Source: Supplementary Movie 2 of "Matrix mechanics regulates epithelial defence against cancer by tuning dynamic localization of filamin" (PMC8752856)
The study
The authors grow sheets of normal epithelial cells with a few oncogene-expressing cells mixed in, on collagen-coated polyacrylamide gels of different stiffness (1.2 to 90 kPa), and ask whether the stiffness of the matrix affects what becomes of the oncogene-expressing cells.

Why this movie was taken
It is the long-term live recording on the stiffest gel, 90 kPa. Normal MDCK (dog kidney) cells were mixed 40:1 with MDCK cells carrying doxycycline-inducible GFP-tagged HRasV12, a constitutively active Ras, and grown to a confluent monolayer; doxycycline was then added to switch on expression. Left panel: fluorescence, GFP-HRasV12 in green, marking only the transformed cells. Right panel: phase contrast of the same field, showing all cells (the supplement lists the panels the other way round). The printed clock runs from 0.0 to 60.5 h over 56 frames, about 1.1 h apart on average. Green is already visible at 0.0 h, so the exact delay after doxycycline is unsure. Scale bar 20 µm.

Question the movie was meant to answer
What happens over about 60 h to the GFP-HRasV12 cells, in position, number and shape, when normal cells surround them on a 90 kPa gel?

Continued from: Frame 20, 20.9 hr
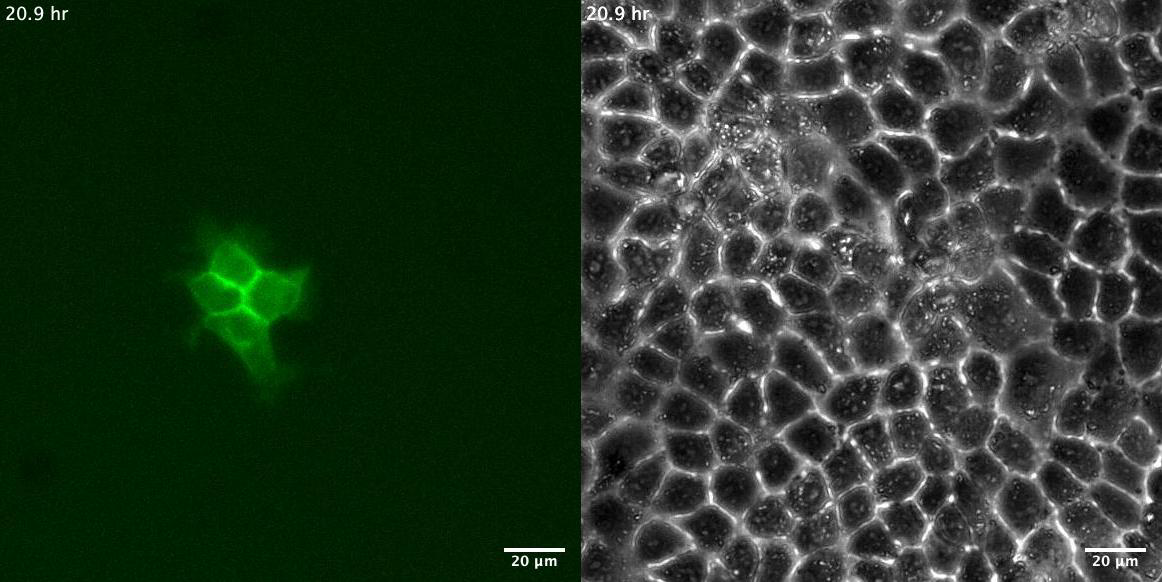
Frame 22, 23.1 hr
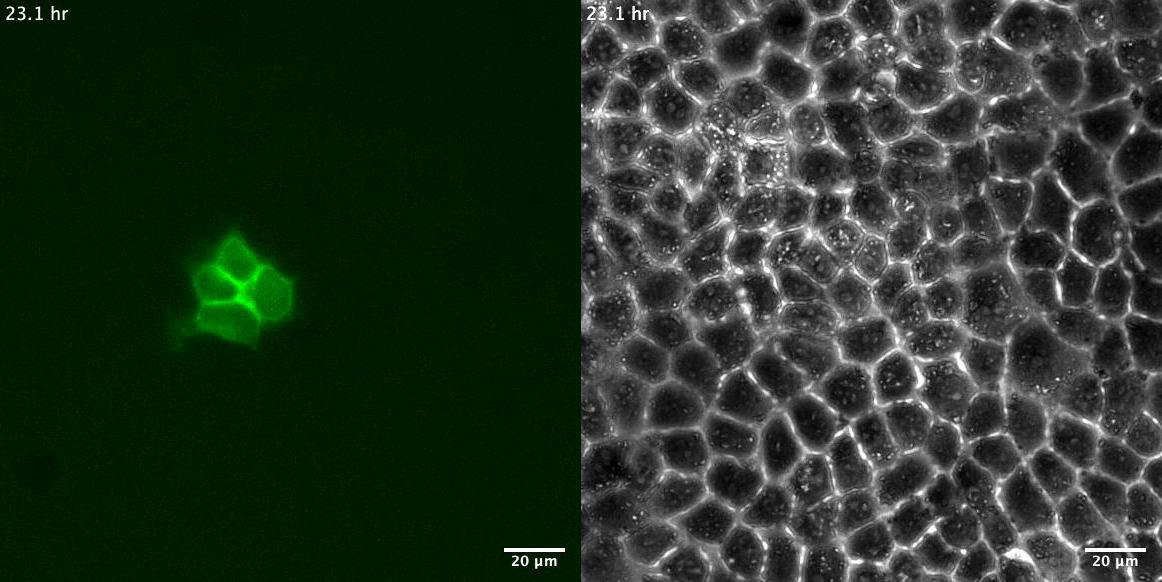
The four mutants are drawing in their protrusions and packing more tightly, so the spreading at 20.9 h was another reversible bout of probing. By 22.0 h the lower mutant had withdrawn its roughly 20 µm tail and most of its sisters' fans had faded. By 23.1 h it is a broad, block-shaped cell with only a faint GFP-positive stub on its other flank. Junctional tension and adhesion probably now outweigh protrusion. The bright borders and the new contact between the facing sisters persist, which supports a completed neighbour exchange. None has divided or left, and in phase contrast all four fit into the sheet as polygonal cells with fine rims.

The normal sheet is also becoming more orderly: much of the granular, overlapping area beyond the group now reads as separate small polygons. This argues against lasting stratification there, although focus may contribute. The granular GFP-negative cells beside the group remain intact, with compact rounded outlines and fewer bright granules, so compression has not visibly killed them.

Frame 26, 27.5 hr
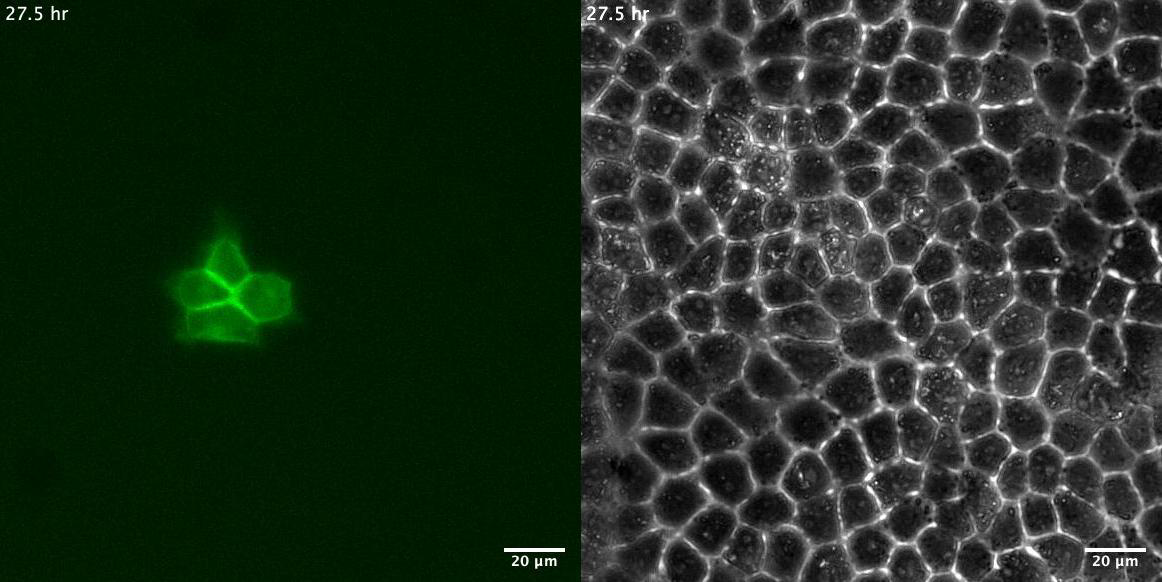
The four mutants remain a stable, adherent island, anchored but still probing: none divides, leaves or rounds up, and their bright GFP-HRasV12-lined borders keep nearly the same pattern. Protrusion has changed hands again. The lower mutant's stub faded as that cell flattened into a broad block with a sharp outer edge, while the mutant opposite it grew a faint, tapering process of about 10 µm by 27.5 h. So protrusive activity continues, but without sustained spreading.

The larger change is among normal cells well away from the island. Two unusually broad, flat cells lost their clear outlines by 24.2 h, when a bright, granular, rounded body overlapped the area; by 26.4–27.5 h several ordinary-sized polygons occupied it. Division of the large cells is likely, though contraction with neighbours moving in is possible. The bright body gave way to flat, adherent cells, arguing against simple extrusion. Elsewhere granular overlap has shrunk further, so the sheet is becoming more uniform while retaining its mutants.

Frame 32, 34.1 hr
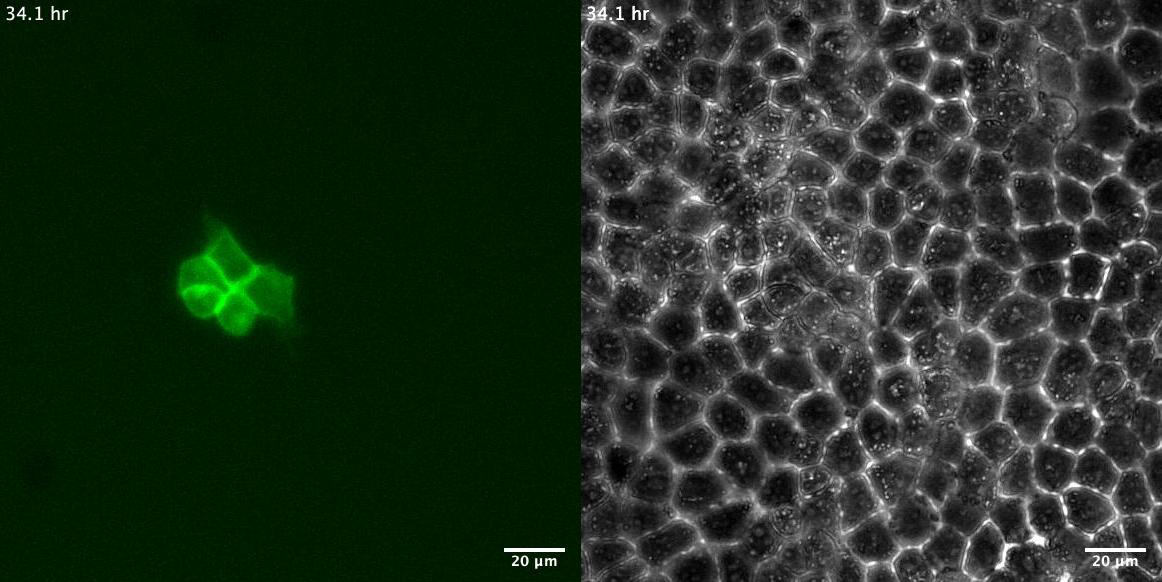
The mutant island has probably grown from four cells to five by division, while staying in the sheet. The lower mutant, a broad block at 27.5 h, narrowed and became angular, then rounded into a bright-edged body by 33.0 h. By 34.1 h two smaller, rounded GFP-HRasV12-lined lobes occupy its place, as expected for daughters just after cytokinesis, though no chromosomes or furrow are resolved. This comes about 18–20 h after the divisions inferred at 14–16 h, a plausible MDCK cycle, so confinement has not stopped proliferation.

Protrusion persisted in the sisters: one extended a faint fan, another put out a pointed process around 31 h that was withdrawn by 33 h, and a small fan remains on the opposite flank. Their bright mutual borders held, so adhesion still outweighs dispersal.

Normal cells near the island have again become granular, with small or overlapping outlines, so the ordering I described earlier was temporary; renewed crowding is likely, though focus may contribute.

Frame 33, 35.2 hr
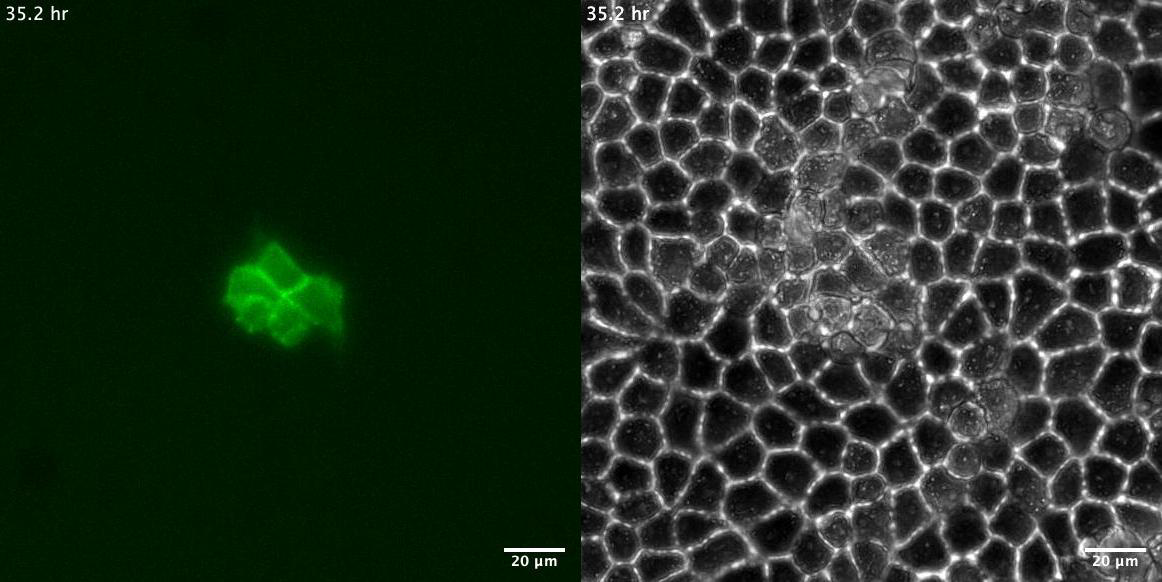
The newborn mutant daughters are re-spreading and re-adhering to their sisters, which supports the division inferred at 34.1 h: the two rounded lobes have become lower-contrast, angular cells with fine, scalloped GFP-HRasV12-positive margins, probably the start of renewed Rac-driven protrusion. Five cells remain around the same central junction. The sister on one flank has drawn its pointed fan back to a faint trace, while the fan on the opposite flank persists. The island has not migrated, because normal cells across the field are displaced equally, as expected from a stage shift.

The normal sheet now shows crisp, continuous borders and dark interiors, partly from refocusing. Against it, the mutants and a trail of GFP-negative cells remain pale and granular, with rounded, overlapping outlines and small bleb-like profiles beside the daughters. These cells are therefore probably domed or partly layered, which fits local crowding, but neither expulsion nor death is shown. My earlier descriptions of the island as fitting flush within the sheet may have understated its height.

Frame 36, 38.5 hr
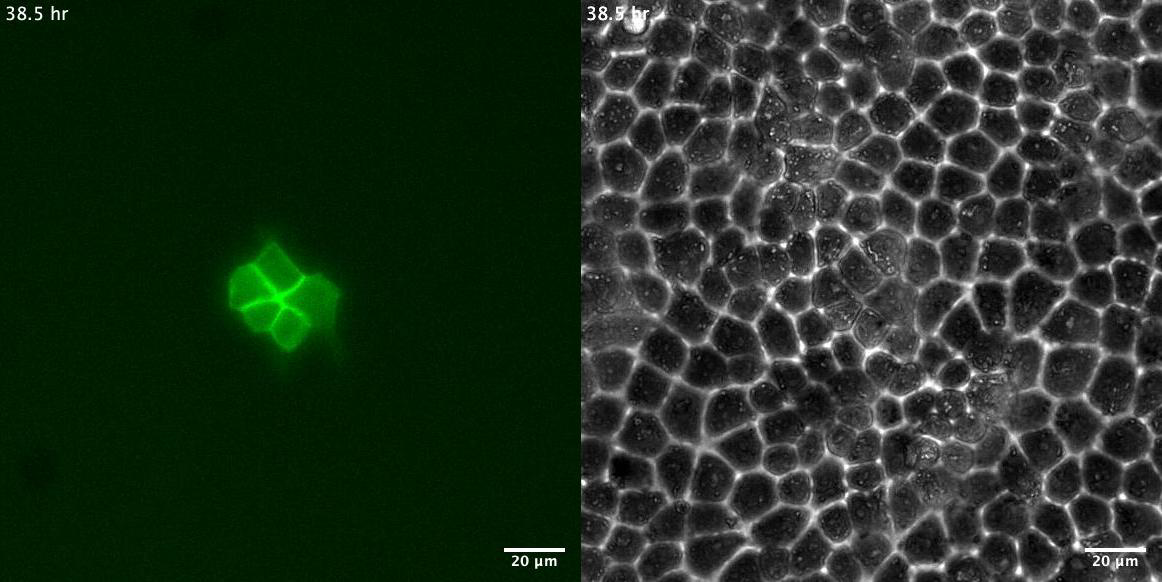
The mutant island has finished absorbing its newest division and is again a tight epithelial cluster, five cells strong and still in the sheet. By 36.3 h the two daughters had lost their scalloped margins. Their GFP-HRasV12-lined borders then straightened and sharpened, and the sisters' borders now radiate from one bright central junction, probably because renewed cadherin adhesion and junctional tension are pulling the contacts taut. In phase contrast the daughters are small polygons with fine outlines, and the bleb-like profiles beside them have gone. Those profiles were therefore transient, perhaps post-mitotic, and the island looks less domed than I proposed at 35.2 h, though focus also changed.

Protrusion has not stopped: the mutant on one flank keeps a broad, diffuse edge with a faint trailing process, and a dim patch lies beyond the daughters, both probably basal.

Normal cells near the island have mostly resolved into distinct polygons, while a granular, overlapping patch has become more prominent farther off. Crowding thus seems to shift around the sheet rather than build specifically against the mutants.

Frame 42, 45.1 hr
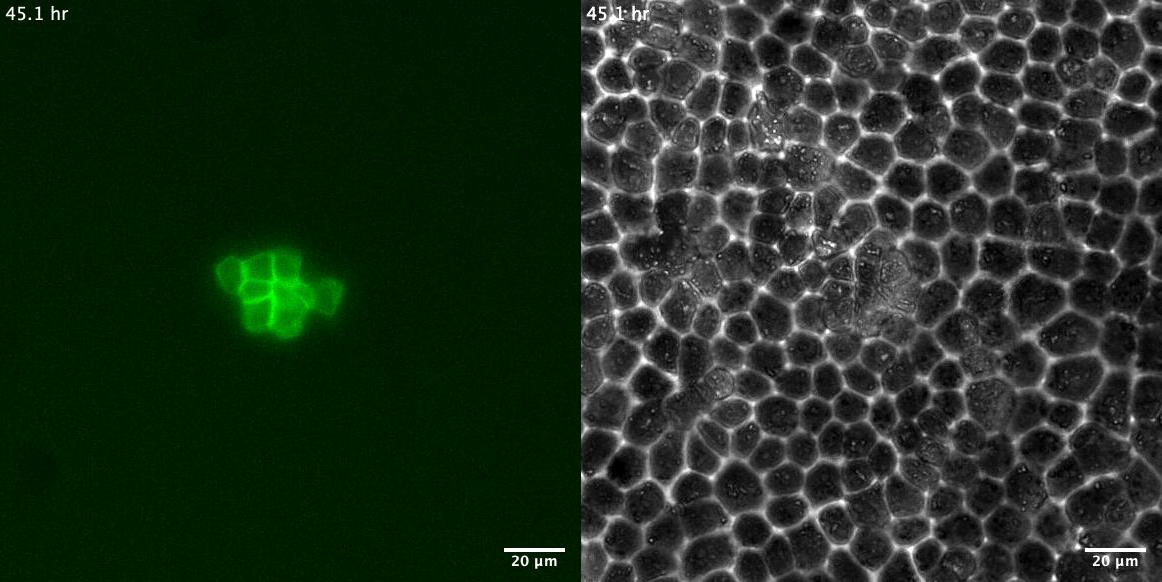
The mutants are multiplying inside the sheet, in a clustered round that has probably taken the island from five cells to eight. By 39.6 h the cells on opposite flanks had become round. By 40.7 h new GFP-HRasV12-lined borders divided both regions, giving about seven cells, and by 44.0 h a bright new border split the upper cell too. Mitotic figures are not resolved, but eight is the number expected if all four earlier sisters have now divided once. The lower one took 18–20 h after the divisions at 14–16 h, the flank cells about 24–26 h and the upper cell about 27–30 h, so the sisters' cycles differ widely.

The island's footprint has not grown, so each mutant is smaller. Normal cells are shrinking too as their own number rises, so crowding is sheet-wide. The long faint processes have mostly gone, while two daughters now sit at the ends, one joined by a narrow neck.

In phase contrast one side of the island is pale, granular and overlapping, with a bright cleft along the new border. There GFP shows one inner mutant overlapping its lower sister with only a faint border, so they are probably partly layered. No mutant has been expelled. Far away, a compact, bright, GFP-negative body on the sheet since 35.2 h has gone by 41.8 h, perhaps a shed normal cell or debris.

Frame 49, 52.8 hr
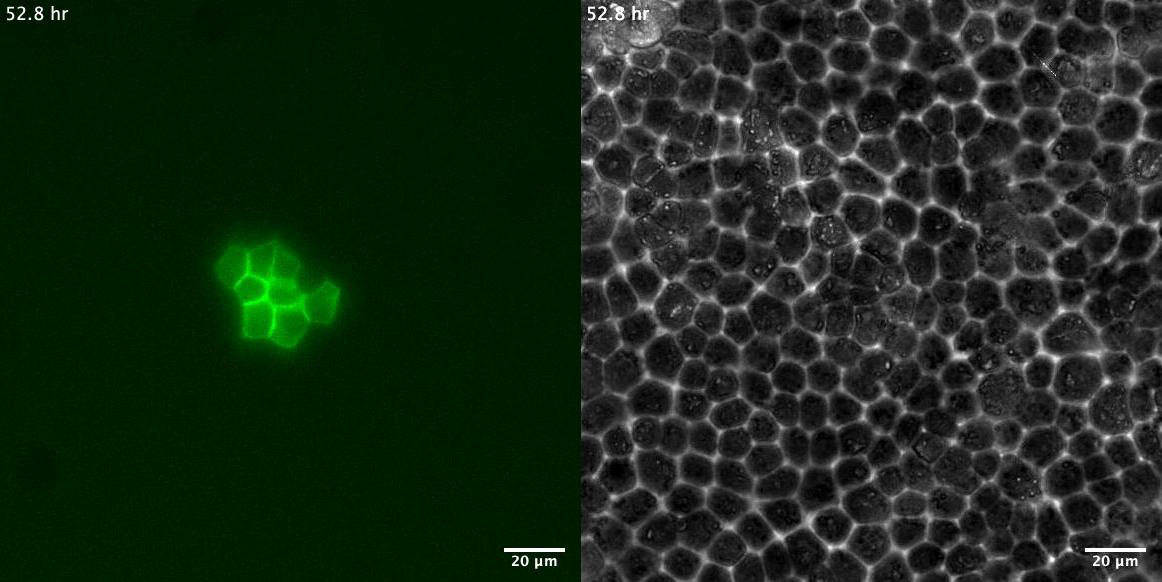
The mutant island has paused its multiplication and is repacking and spreading into an epithelial mosaic that remains embedded in the sheet. I still count eight GFP-HRasV12-lined cells, with no division or loss, as expected if most left mitosis only hours ago. The inner mutant that overlapped its lower sister, with almost no visible border at 46.2 h, is separated from her by a clear border by 49.5 h and is a distinct polygon by 52.8 h. It has probably settled from a layered position into the plane of the sheet. Over the same hours the island's footprint grows by roughly 10–20%, even as the normal cells around it become smaller, so the mutants are gaining ground without dividing.

The long, straight border running through the island has broken into a zigzag of three-way junctions, and the cell at one end has exchanged its narrow neck for a polygonal body and a broader contact. Junctional tension and cadherin adhesion probably drive both changes. Another inner mutant is small, with a bright continuous outline, but shows no sign of leaving. No long protrusions are evident.

The pale, granular side stayed prominent to about 50.6 h, then faded into fine polygons, which fits the layering relaxing, though focus contributes. A granular normal cell beside the island persists. Far away, a raised, granular GFP-negative patch has been visible since 47.3 h and has become brighter and lobed, perhaps a bulging or extruding group of normal cells.

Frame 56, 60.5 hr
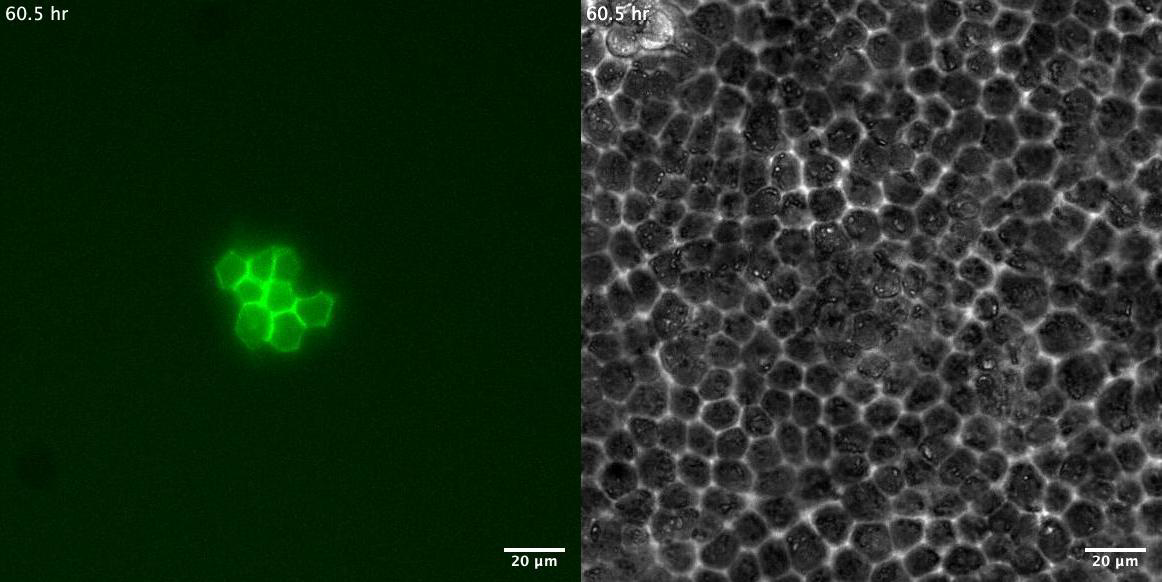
The mutant island ends the recording as a settled part of the epithelium, retained rather than expelled. All eight GFP-HRasV12-lined cells remain, with none lost or divided, and the footprint gained earlier is held. Their outlines have become more regular: the small inner mutant has lost its tight, bright ring, so it was not being squeezed out. The lower-left cell has broadened and rounded, perhaps growing or swelling before mitosis. The daughters born around 34 h have apparently gone 26 h without dividing, but three mutants of the previous generation took about 24–30 h, so this is not yet evidence of a slowed cycle.

The mutants now average about 110–140 µm² each, close to the roughly 115–125 µm² of cells across the field, so they do not look specially compressed. On one flank of the island, normal cells have become paler, granular and overlapping, suggesting renewed crowding or layering, though overall contrast also fell. The distant raised, GFP-negative body persists.

Over 60 h the pair probably grew to eight by division, kept its place among its neighbours and exchanged spreading protrusions for compact polygons. This fits failed extrusion on 90 kPa, but attributing that to stiffness requires the softer gels.

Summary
An MDCK sheet balances cadherin adhesion and actomyosin tension against integrin grip on the matrix. In other work, normal cells often use this machinery to squeeze RasV12 neighbours out apically, with filamin and vimentin accumulating at the interface (PMC7080752). Here, two adjoining GFP-HRasV12 cells rounded at 1.1 h, which could have been early extrusion, but re-packed by 3.3 h. They then turned together by about 30° (5.5 h) and sent out faint processes, probably basal, up to 50–60 µm long between 7.7 and 13.2 h. A mutant outside the field probably did the same: a separate process of about 35 µm entered by 14.3 h and was gone by 20.9 h. Inferred divisions at 14–16 h made four cells, which formed a clover joined at one bright junction by 18.7 h and then exchanged neighbours. One more division at 33–34 h made five, and a clustered round at 39.6–44.0 h made eight. One newborn mutant first overlapped a sister, then settled into the sheet by 52.8 h. Long protrusions largely disappeared as the island became a mosaic of compact polygons, still intact at 60.5 h. The whole sheet became about 2.4 times denser, with shifting granular, overlapping patches that suggest local crowding.

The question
On this 90 kPa gel the mutants stayed in the sheet, multiplied from two to eight and did not disperse. Once displacement shared by the whole field is removed, the island stayed within roughly 8 µm of its place among its neighbours. Their shape changed from rounded, protrusive cells (0.0–13.2 h) through a clover (18.7 h) to small, tightly joined polygons (60.5 h). The movie answers clearly for retention in this island and well for number and position, although divisions are inferred from new borders. It answers partly for shape, because no side view shows height or basal protrusion. It shows one island, no softer gel and no GFP-only control, so it cannot establish how often extrusion fails or that stiffness is the cause. The paper's first movie, of a much larger mutant patch, shows what is absent here: cells that round up and become strongly refractile within about 6 h.

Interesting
1. The mutants multiplied fourfold while the sheet became about 2.4 times denser, and the island's footprint grew by about 30% between 12.1 and 60.5 h, much of it after the last division. They ended about the same size as the cells around them. This may reflect a mild growth advantage or chance in one clone; confidence is low. Inferred mutant cycles ranged from 18 to 30 h, so the 26 h without division after the last 34 h birth does not show arrest. Elsewhere, dense MDCK sheets hold some cells in G2 (PMC7617330). A FUCCI reporter in mutants and neighbours, over many islands and seeding densities, would test whether Ras relaxes that control.

2. Long protrusions faded as the mutants multiplied and the whole sheet densified. Sister adhesion or lack of basal space may suppress Rac-driven spreading. The decline is fairly certain, its cause a guess. Confocal side views with a Rac sensor, comparing single mutants with clusters and sparse with dense sheets, would separate these; E-cadherin depletion in mutants would test adhesion.

3. Granular or raised GFP-negative cells appeared beside the mutants and far away, including a compact body at 35–41 h and a lobed one from 47.3 h to the end. Normal cells may be extruded by general crowding, or compete with mutants locally. Confidence is low, as focus varied. Caspase-3 reporters and mapping against distance from mutants would help.

